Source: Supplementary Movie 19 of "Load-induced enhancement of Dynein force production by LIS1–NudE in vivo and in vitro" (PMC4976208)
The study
The authors use an optical trap to measure the forces that microtubule motors exert on lipid droplets, in living COS1 cells and in a cell-free assay, and test the part played by the dynein regulators LIS1, NudE/NudEL and dynactin.

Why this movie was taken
It belongs to the cell-free assay. Lipid droplets purified from COS1 cells by flotation are brought by the optical trap to taxol-stabilised, polarity-marked microtubules fixed on a coverslip, with ATP added. No antibody or protein fragment treatment is mentioned for this movie. The image is a single grey panel, apparently DIC (transmitted light, no fluorescent marker), in which objects show a bright and a dark side. In this assay minus ends are marked by beads on microtubule seeds or by axonemes; which was used here is not stated. The printed word "Minus" presumably marks the minus-end side. A clock is printed at the top, but its format and the frame interval are not explained. Scale bar 1 µm.

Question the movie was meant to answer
How does a purified droplet behave on a microtubule of known polarity when held in the trap?

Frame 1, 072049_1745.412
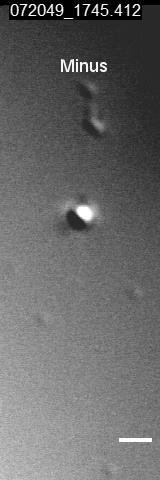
The droplet is a storage organelle, a core of neutral lipid wrapped in a phospholipid monolayer, and it has been taken out of its COS1 cell probably with some of its transport machinery still attached. In cells, such droplets are carried toward microtubule minus ends by cytoplasmic dynein, helped by dynactin, LIS1 and NudE/NudEL, and toward plus ends by kinesins, usually kinesin-1. Here the cytoplasm is gone. Only motors and regulators that stayed on the surface can act, fuelled by the added ATP, on a stabilised track that cannot grow or shrink. The trap pulls like a spring: the farther motors drag the droplet from its centre, the harder it pulls back, so displacement reports force and direction reports which motor class is winning.

At this moment the droplet is a single compact body, somewhat under 1 µm across, with the strong relief expected of refractile lipid. It sits about 2.5–3 µm from the weaker objects beside the "Minus" label, which may be the bead or axoneme marking the minus end. The microtubule itself cannot be made out. The droplet is presumably in the trap, but one frame cannot show whether any motor has engaged; movement toward the labelled end would point to dynein.

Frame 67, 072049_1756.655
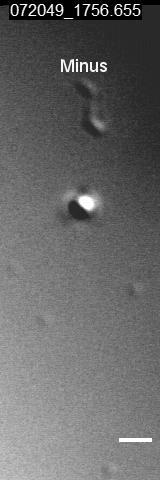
The droplet has left its holding position and advanced about 0.3 µm toward the labelled minus end, the direction in which dynein would carry it. The fixed objects near the label did not move, so this is travel of the droplet itself and not drift of the chamber. For about 10 s it kept its place to within roughly 0.02 µm, and the whole advance falls within the last second, at about 0.4 µm/s once under way. The clock steps match standard video frames, so it reads seconds.

Most likely the early stillness was the trap holding a droplet with no motor yet bound productively, and dynein retained on its surface then engaged the track and stepped along it using ATP. A droplet already bound but stalled against the trap would look similar. If the trap is still on and centred at the earlier position, the motors now pull against a substantial restoring load, yet they show no sign of slowing. The frames cannot exclude that the operator moved the trap or released it.

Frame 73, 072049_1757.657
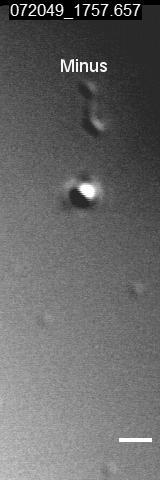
Motors on the droplet keep carrying it toward the minus end, most likely dynein walking processively on ATP. The droplet advances almost straight by about 0.35–0.4 µm in one clock unit, in three similar increments with no pause, reversal or slip back, while the objects near the label stay put. If the clock reads seconds, that is about 0.35–0.4 µm/s. Unbroken, one-way travel fits a motor team that keeps at least one head bound, with no visible win by plus-end kinesin.

The droplet is now roughly 0.65 µm from its holding position, yet any slowing is no larger than the measuring error. A stationary trap should oppose it increasingly, and its grip usually fails within several hundred nanometres. The trap has therefore probably been switched off or escaped, which weakens my earlier suggestion of a substantial restoring load. A trap moved by the operator could still produce this glide, so the distance cannot be read as force.

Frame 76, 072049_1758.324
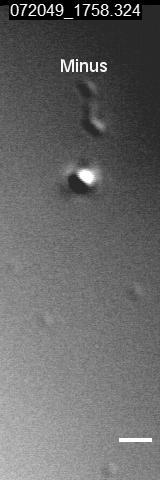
Dynein, the likeliest motor here, is now hauling the droplet faster. The droplet gains another 0.4–0.45 µm toward the minus end in 0.67 clock units, about 0.65 per second if the clock reads seconds, compared with 0.35–0.4 before. The second half covers more ground than the first, roughly 0.25 versus 0.18 µm, although that difference is close to the measuring error.

The droplet is now over 1 µm from its holding position. Speeding up at this distance is the opposite of what a stationary spring-like trap would produce, so it strengthens the view that the trap is off or has lost its grip. Motors freed from load would probably step nearer their unloaded rate; in other assays mammalian dynein reaches about 0.5–1 µm/s. The droplet strays little sideways and stays in focus, whereas an untethered one would wander by diffusion, so it is probably bound to the microtubule. A trap moved by the operator remains possible.

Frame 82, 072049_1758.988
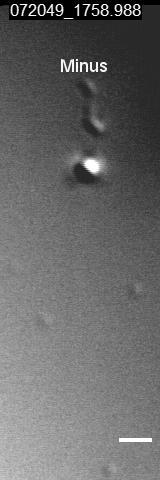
Dynein, still the likeliest motor, keeps carrying the droplet toward the minus end, and the speeding up has levelled off. The droplet gains another 0.35–0.4 µm in 0.66 clock units, about 0.55 per second if the clock reads seconds, close to the previous 0.65 within error. The first half covers roughly 0.15 µm and the second 0.2 µm, too small a difference to call a real change of pace.

The droplet is now about 1.4 µm from its holding position. A speed that no longer depends visibly on distance suggests motors limited by their own stepping cycle and ATP supply, not by a spring-like load, though a moved trap would look the same. The droplet also shifts sideways as it advances, heading roughly toward the fixed objects by the label. It is probably following a slightly angled microtubule, which I cannot see. It has not reached those objects; a gap well over half a micrometre remains, so the run has not yet been tested by the end of the track.

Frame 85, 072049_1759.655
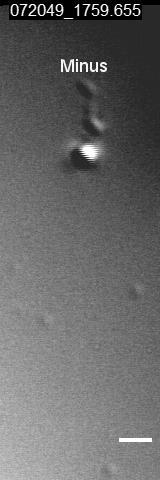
Dynein, still the likeliest motor, brings the droplet close to the marked minus-end structures without a pause or reversal visible at this sampling. The droplet gains about 0.4–0.45 µm in 0.67 clock units, roughly 0.65 per second if the clock reads seconds. The second half covers nearly twice the first, about 0.28 versus 0.15 µm, perhaps because motors bind, release and share work unevenly, or because the loosely held droplet swings on its tether.

The droplet also shifts about 0.1 µm sideways, then partly back. Its comb-like edge, absent from the fixed objects, suggests further sideways movement while this one video frame was recorded, too fast for stepping and more like thermal wobble on flexible motor tethers. That weakens my suggestion that the earlier sideways shift traced an angled microtubule. A moved trap could still guide the run.

The droplet is now about 1.8 µm from its holding position, with only about 0.3 µm between its edge and the nearest fixed object.

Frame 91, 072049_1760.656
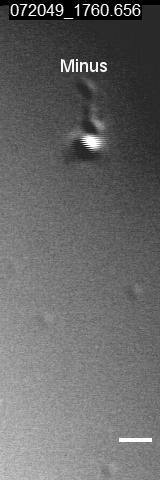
The droplet reaches the marked minus-end structures, and its motor-driven run, most likely by dynein, becomes uneven. It gains only about 0.25–0.3 µm in one clock unit, about half the previous rate: barely 0.05–0.1 µm in the first third, about 0.2 µm in the second, and no measurable advance in the last. The fixed objects have not moved, and the droplet's edge now meets the nearest one within optical resolution, about 2.1 µm from the holding position.

The droplet may have run into a bead or axoneme at the end of the track, or its motors may have run out of microtubule. One short halt does not prove arrest, because the droplet also nearly paused earlier, before contact, then moved on. A moved trap being stopped here would look the same.

The comb-like edge is back, so the halted droplet probably still wobbles sideways on flexible motor tethers and is not rigidly stuck. It has not slipped back or reversed, so plus-end kinesin shows no visible win.

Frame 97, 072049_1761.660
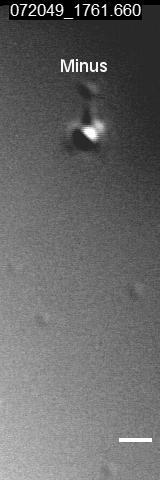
Motors on the droplet, most likely dynein, are pulling it onward again, so the short halt at the marker was not arrest. The droplet gains about 0.25–0.3 µm in one clock unit, in three similar increments of just under 0.1 µm without reversal. That is about half its earlier free-running pace.

The droplet now overlaps the nearest fixed object, which has not been pushed aside. This corrects my suggestion that the droplet had hit a stop or run out of track: usable microtubule probably continues here, and the droplet is rolling or sliding over or beside the object. The slowing could come from rubbing against that object, from fewer engaged motors, or from a crowded or bundled track near the minus end. A trap moved by the operator remains possible.

The droplet is now about 2.4 µm from its holding position. Its comb-like edge comes and goes, consistent with intermittent wobble on flexible tethers, and plus-end kinesin still shows no win.

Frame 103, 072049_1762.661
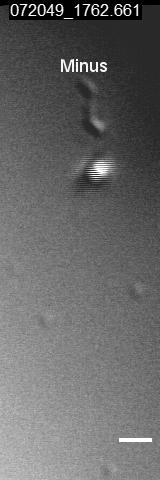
The droplet has most likely lost its motor attachment near the marked minus end. It first falls back about 0.25 µm, holds for a third of a clock unit with no change beyond measuring error, then jumps about 0.9 µm away within the next third, also drifting about 0.2 µm sideways. The marker objects stay put, now clear of the droplet.

If the clock reads seconds, the jump is about 2.7 µm/s, well above the roughly 0.5–1 µm/s typical of kinesin-1 in other assays. Kinesin could account for the first slip, but stepping hardly explains the jump. Dynein probably let go in stages, perhaps at the end of usable track or while rubbing against the marker. Free diffusion could carry a droplet this size that far, though an operator-moved trap could also have pulled it off. The stronger comb-like edge fits looser, faster movement.

The droplet is now about 1.3 µm from its holding position. My earlier inference that usable track continues past the marker is weakened.

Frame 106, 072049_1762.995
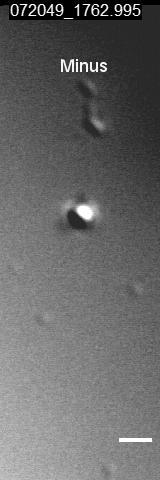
The droplet has most likely been recaptured by the optical trap after its motors, probably dynein, released the microtubule. It travels about 1.4 µm farther from the minus-end marker in 0.33 s, including roughly 0.5 µm sideways, at least 4 µm/s. That is well beyond the kinesin-1 speeds seen in other assays, so a plus-end motor run is very unlikely.

The droplet lands within about 0.02 µm of its opening position, both along the track and across it, and becomes as quiet as it was then. Such an exact return points to a trap still centred on the opening position and makes free diffusion alone very unlikely. It also makes it less likely that the operator had dragged the droplet along the outward run, although a trap moved out and put back exactly would look the same.

The fast wobble seen during the outer part of the run, absent at the start and absent again now, fits a droplet that was outside the trap's firm grip there. Whether the trap stayed on and the motors escaped it, or was switched off and on again, remains unknown, so this return cannot give the motor force.

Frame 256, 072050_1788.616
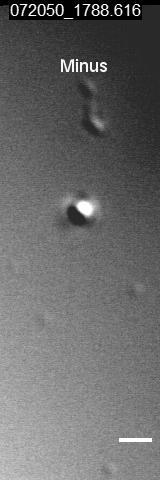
Motors on the trapped droplet, most likely dynein, now pull repeatedly against the trap, stall, let go and rebind. The droplet rests at the trap centre for about 6 s. It then climbs about 0.09 µm toward the minus end within a third of a second and slows to a stop near 0.13 µm. After about 1.5 s in all it snaps back to its resting place within a third of a second (1771.4), and it has climbed to the same height again within the next second or so. This second stall lasts over 5 s before another snap-back (1778.0), and the droplet is climbing again a third of a second later. Sideways change is negligible and the marker stays fixed.

A climb that slows as the trap load grows, followed by a sudden fall to one fixed place, is what motors pulling against a trap produce. Kinesin pulling away from the raised position would give a slow fall and a fast return, and a hand-moved trap would not slow in this way. Three falls that stop part-way, at about 0.07–0.10 µm, probably mean that some motors of a team slipped while others held, or that all rebound before the fall finished.

Such quick rebinding suggests that active dyneins lie within reach of the track; for dynein on Drosophila lipid droplets a binding rate of about 1.6 per second has been estimated (PMC5954897). The interval ends with the droplet stalled about 0.14 µm off centre. Trap stiffness is not given, so this cannot be read as force.

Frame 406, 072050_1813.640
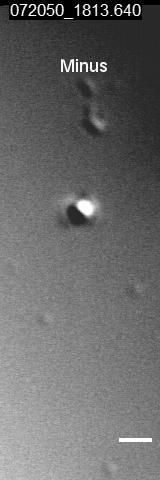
The motors, most likely dynein, hold one long stall against the trap. The droplet stays 0.12–0.165 µm toward the minus end of the trap centre at every moment of these 25 s and never falls back to its resting place, while the marker stays fixed. Counted from the last rebinding, the stall has now lasted about 35 s.

The pull is not a rigid lock. The droplet creeps from about 0.14 to 0.16 µm in the first 10 s or so, and it later sags and regains 0.02–0.03 µm more than once, several times the jitter of the resting droplet. A motor team taking small forward and backward steps under load would look like this, whereas passive sticking to the track or glass should hold one place. The same height was reached by climbing from the trap centre in the previous interval, which also argues against a trap adjustment.

So long a hold is unusual for mammalian dynein alone. Dynein working with LIS1 and NudEL detaches slowly under load (PMC6335402), so retained regulators are a plausible explanation, but nothing here shows them acting. A release and rebinding completed within a third of a second could still be missed.

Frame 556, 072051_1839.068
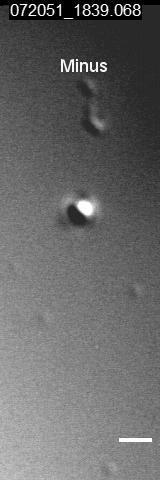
The same stall continues, with motors, most likely dynein, now slipping briefly and regaining ground without letting go. The droplet mostly stays about 0.14–0.175 µm toward the minus end of the trap centre. Twice it drops suddenly by 0.06–0.07 µm, to about 0.12 µm at 1829.0 and to 0.10 µm at 1837.7, and climbs back over the next 1–2 s. The second drop is caught in progress, with the droplet displaced between the two halves of a single video frame, so it was very fast. The marker stays fixed.

A sudden partial drop and a slower recovery fit a team in which one or more motors detach under load while the rest hold and the lost motors then rebind, although a backward slip of the whole team would look similar. Either way the motors are engaged and working, not idle. A passive bond would not climb back.

No full release is seen, so the stall has now lasted about 61 s since the last rebinding. This strengthens the case for an unusually persistent pull, perhaps prolonged by LIS1 and NudE retained on the droplet, which this movie cannot test. There is no movement to the plus-end side of the trap centre.

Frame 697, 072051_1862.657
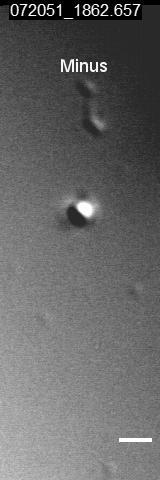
The long stall ends: the motors, most likely dynein, let go completely, and the droplet is soon pulled out again. Early in the interval the pull is at its strongest so far, lifting the droplet to about 0.18 µm for nearly 2 s before it slips back to 0.13 µm and settles near 0.15 µm. Then, at 1858.9, it falls all the way to its resting place at the trap centre within a third of a second. That ends a stall of about 80 s, with no earlier full release since 1778.0.

The droplet rests at the trap centre for about 1.3 s and keeps still, so it is held by the trap and not stuck to the track or glass. It then climbs about 0.07 µm in a third of a second, slows to reach 0.13 µm, drops to about 0.04 µm at 1862.0, and is back near 0.12 µm at the end. The marker stays fixed.

Fast falls, slower and slowing climbs, and a return to the place where the droplet has rested before identify the minus-end side as the side toward which motors pull. Its appearance also returns to that of the earlier unbound droplet while it rests, probably because bound motors slightly turn it or change its height. No kinesin run to the plus-end side is seen.

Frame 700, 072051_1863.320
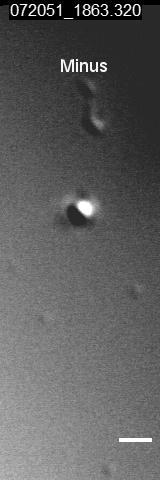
The motors, most likely dynein, finish winning back the ground lost in the last slip. Over these 0.66 s the droplet moves about 0.03 µm farther toward the minus end, from 0.12 to 0.15 µm off the trap centre, with the marker fixed. That completes a climb that began when it dropped to about 0.04 µm just before.

The last stretch is covered at only about 0.05 µm/s, roughly a tenth of the pace of the earlier long run and well below the start of this climb. Slowing as the trap load rises is what motors near stall should show. The displacement is several times the jitter of the resting droplet and follows the climb without a break, so thermal movement alone is unlikely.

The droplet returns to the offset it held through the long stall, probably because a similar number of motors meets the same trap load.

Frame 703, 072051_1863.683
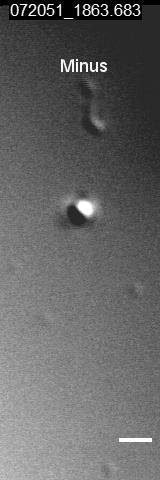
The droplet has reached its stall position, where the pull of its motors, most likely dynein, balances the trap. Over these 0.36 s it moves by no more than about 0.002 µm and stays 0.15 µm toward the minus end of the trap centre, whereas unloaded dynein at its earlier pace would have carried it about 0.2 µm. The climb of the last interval has therefore stopped where earlier pulls also stopped, as expected of motors that advance until the load halts them.

The lower marker object stays put, but the upper one now has a comb-like edge, which suggests that it wobbles thermally and is only partly fixed to the glass. A comb-like edge therefore reports movement of whichever body shows it; the stalled droplet shows none and is held firmly between its motors and the trap.

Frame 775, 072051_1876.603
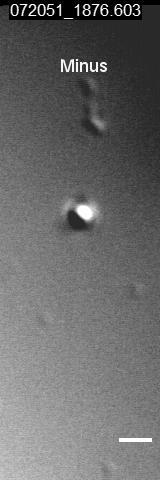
The motors, most likely dynein, let go again after a stall of about 14 s, and the trap pulls the droplet back to its centre. The droplet holds about 0.15 µm toward the minus end until 1876.3, then falls about 0.14 µm within a third of a second, with almost no sideways change while the marker stays put. It ends within about 0.01 µm of where it rested before the first pulls and after the 80 s stall.

The fall is again abrupt and complete and ends at the same place, which fits detachment of every motor in the team followed by elastic return in the trap. A kinesin pull would be expected to slow under load and to stop at no fixed place. An operator stepping the trap could give the fall but not the slowing climbs seen earlier.

The droplet's relief changes back to its unbound look at the same moment, so bound motors probably tilt it or shift its height slightly. In other work dynein with LIS1 and NudEL detaches slowly under load (PMC6335402); the very different stall lengths here, 14 s against 80 s, are what chance detachment of a small team could give.

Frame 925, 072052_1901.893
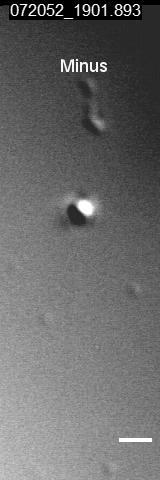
The motors, most likely dynein, rebind and hold a new long stall. The droplet rests at the trap centre for just under 2 s, then climbs about 0.08 µm toward the minus end in a third of a second and reaches 0.13 µm in the next. It gains the remaining ground slowly, sagging once to about 0.12 µm and then rising to 0.16–0.18 µm, where it stays for the rest of the interval. Sideways change is small and the marker is still.

The climb again starts fast and slows as the load grows, so motors are doing the pulling and the low position is the trap centre. The slightly higher plateau could mean one more motor sharing the load, or motors settling into a stronger grip, but a different height of the droplet in the trap could do the same.

The stall has lasted about 23 s by the end without a release. Rebinding within about 2 s after complete detachment suggests that active dyneins remain close to the track, so neither loss of motors nor shortage of ATP is evident. No movement to the plus-end side of the trap centre is seen.

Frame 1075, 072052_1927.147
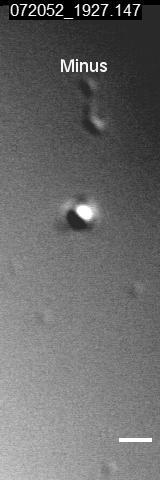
The motors, most likely dynein, slip, recover and finally let go after a stall of about 48 s. At the start the droplet drops from 0.16 to 0.10 µm off the trap centre (1902.2), climbs back to 0.15 µm over about 2 s, and drops to 0.10 µm once more (1905.3). It then sits lower than before, near 0.13 µm, and creeps up to as much as 0.18 µm over some 15–20 s. Between 1926.1 and 1926.5 it falls completely to the trap centre and rests there for the remaining 0.7 s. The marker stays still.

Partial drops followed by slower recovery fit a dynein team in which some motors detach and rebind while the others carry the load. The lower plateau afterwards may mean fewer motors engaged, and the slow creep upward that lost members rejoin, though steps of single motors are too small to resolve here.

The final fall ends at the same resting place as the earlier ones, so that place is the trap centre and the pull was toward the minus end. A passive bond would not creep forward under load before breaking.

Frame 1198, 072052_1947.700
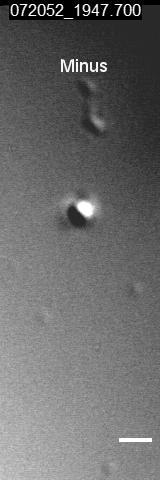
Motors on the droplet, most likely dynein, pull and let go more often than before. The droplet leaves the trap centre at about 1927.9, climbs 0.13 µm toward the minus end over roughly 1 s, slowing as it goes, and works up to as much as 0.18 µm despite a brief slip. It then releases completely three times: at 1937.7 after a stall of about 9 s, at 1939.4 after little more than 1 s, and at 1945.6 after about 4 s. It is climbing again a third of a second after the first and third releases, but rests about 2 s after the second. It ends about 0.13 µm off centre. The marker stays still.

The release at 1939.4 is caught in mid-fall: the droplet drops about 0.1 µm between the two halves of one video frame, roughly 6 µm/s, while each climb takes about a second. This contrast shows that motors drive the climbs and the trap drives the falls, so the pull is toward the minus end and kinesin is not needed to explain it.

The shorter stalls could be chance, fewer engaged motors or loss of a stabilising regulator; a few events cannot tell. Quick rebinding shows that active motors are still within reach of the track.

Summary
A lipid droplet purified from COS1 cells carries some of its own motors, which use ATP to step along a fixed microtubule; dynein walks toward the minus end. The droplet sat still in the trap at first (clock 1745, in seconds), then from about 1755.7 ran toward the marked minus end at roughly 0.35–0.65 µm/s. It slowed and briefly halted at the marker structures (1760.7), then crept past the nearest one to about 2.5 µm from its start (1761.7). It then slipped and returned within about 1.3 s (1762–1763), too fast for kinesin-1 stepping, and landed within 0.02 µm of its opening position. It had most likely detached and been recaptured by the trap. From 1769.4 to the end at 1948 its motors pulled against the trap over and over. Each time the droplet climbed 0.1–0.18 µm toward the minus end, slowed, stalled, and snapped back to the same trap centre before climbing again.

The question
The movie answers this well in kind, less well in amount. Held in the trap, the droplet is pulled toward the labelled minus end, as dynein would pull it. It releases completely at least eight times (1771.4, 1778.0, 1858.9, 1876.6, 1926.5, 1937.7, 1939.4, 1945.6) and drops nearly all the way once more (1862.0). Stalls last from about 1 to 80 s, and the droplet leaves the trap centre again within about 0.3–2 s. It spends about 95% of the time after 1769.4 pulled off centre, so its force production is persistent and its rebinding quick. Climbs take about a second and slow with load; falls are far faster, about 6 µm/s where one was caught. This contrast shows that motors drive the climbs and the trap drives the falls, and makes passive sticking or a hand-moved trap unlikely.

Trap stiffness is not shown, so no force can be read. Whether the trap was on during the long run is unknown. Dynein is inferred from direction; no inhibitor or label confirms it.

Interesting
1. Two stalls are very long, about 80 s (1778–1858.9) and 48 s (1878.6–1926), among others of 1–14 s. LIS1 and NudE retained on the droplet may prolong dynein's grip; dynein working with NudEL and LIS1 detaches slowly under load (PMC6335402). A larger motor team could do the same. Confidence is high for the pattern, low for the cause. Blocking LIS1 or NudE on purified droplets, with a calibrated trap, would test it.

2. The droplet passes 0.15 µm without slowing on its long run (1756), yet later stalls near 0.13–0.18 µm every time and never escapes. More dyneins may have been engaged at first, or the trap may have been weaker or off. Its fast wobble grows only beyond about 0.7 µm, which would fit escape from a trap that was still on, but confidence is low. A recorded trap power and repeated releases would help.

3. No pull goes to the plus-end side of the trap centre, although these droplets carry kinesin in cells. A companion movie of another purified droplet shows the same climbs, snap-back and final escape toward an end labelled "Plus". If that label gives the direction, plus-end motors can survive purification, and this droplet may simply have had none near its track. Confidence is low from single droplets. Many droplets on marked microtubules, with dynein or kinesin blocked, would test it.

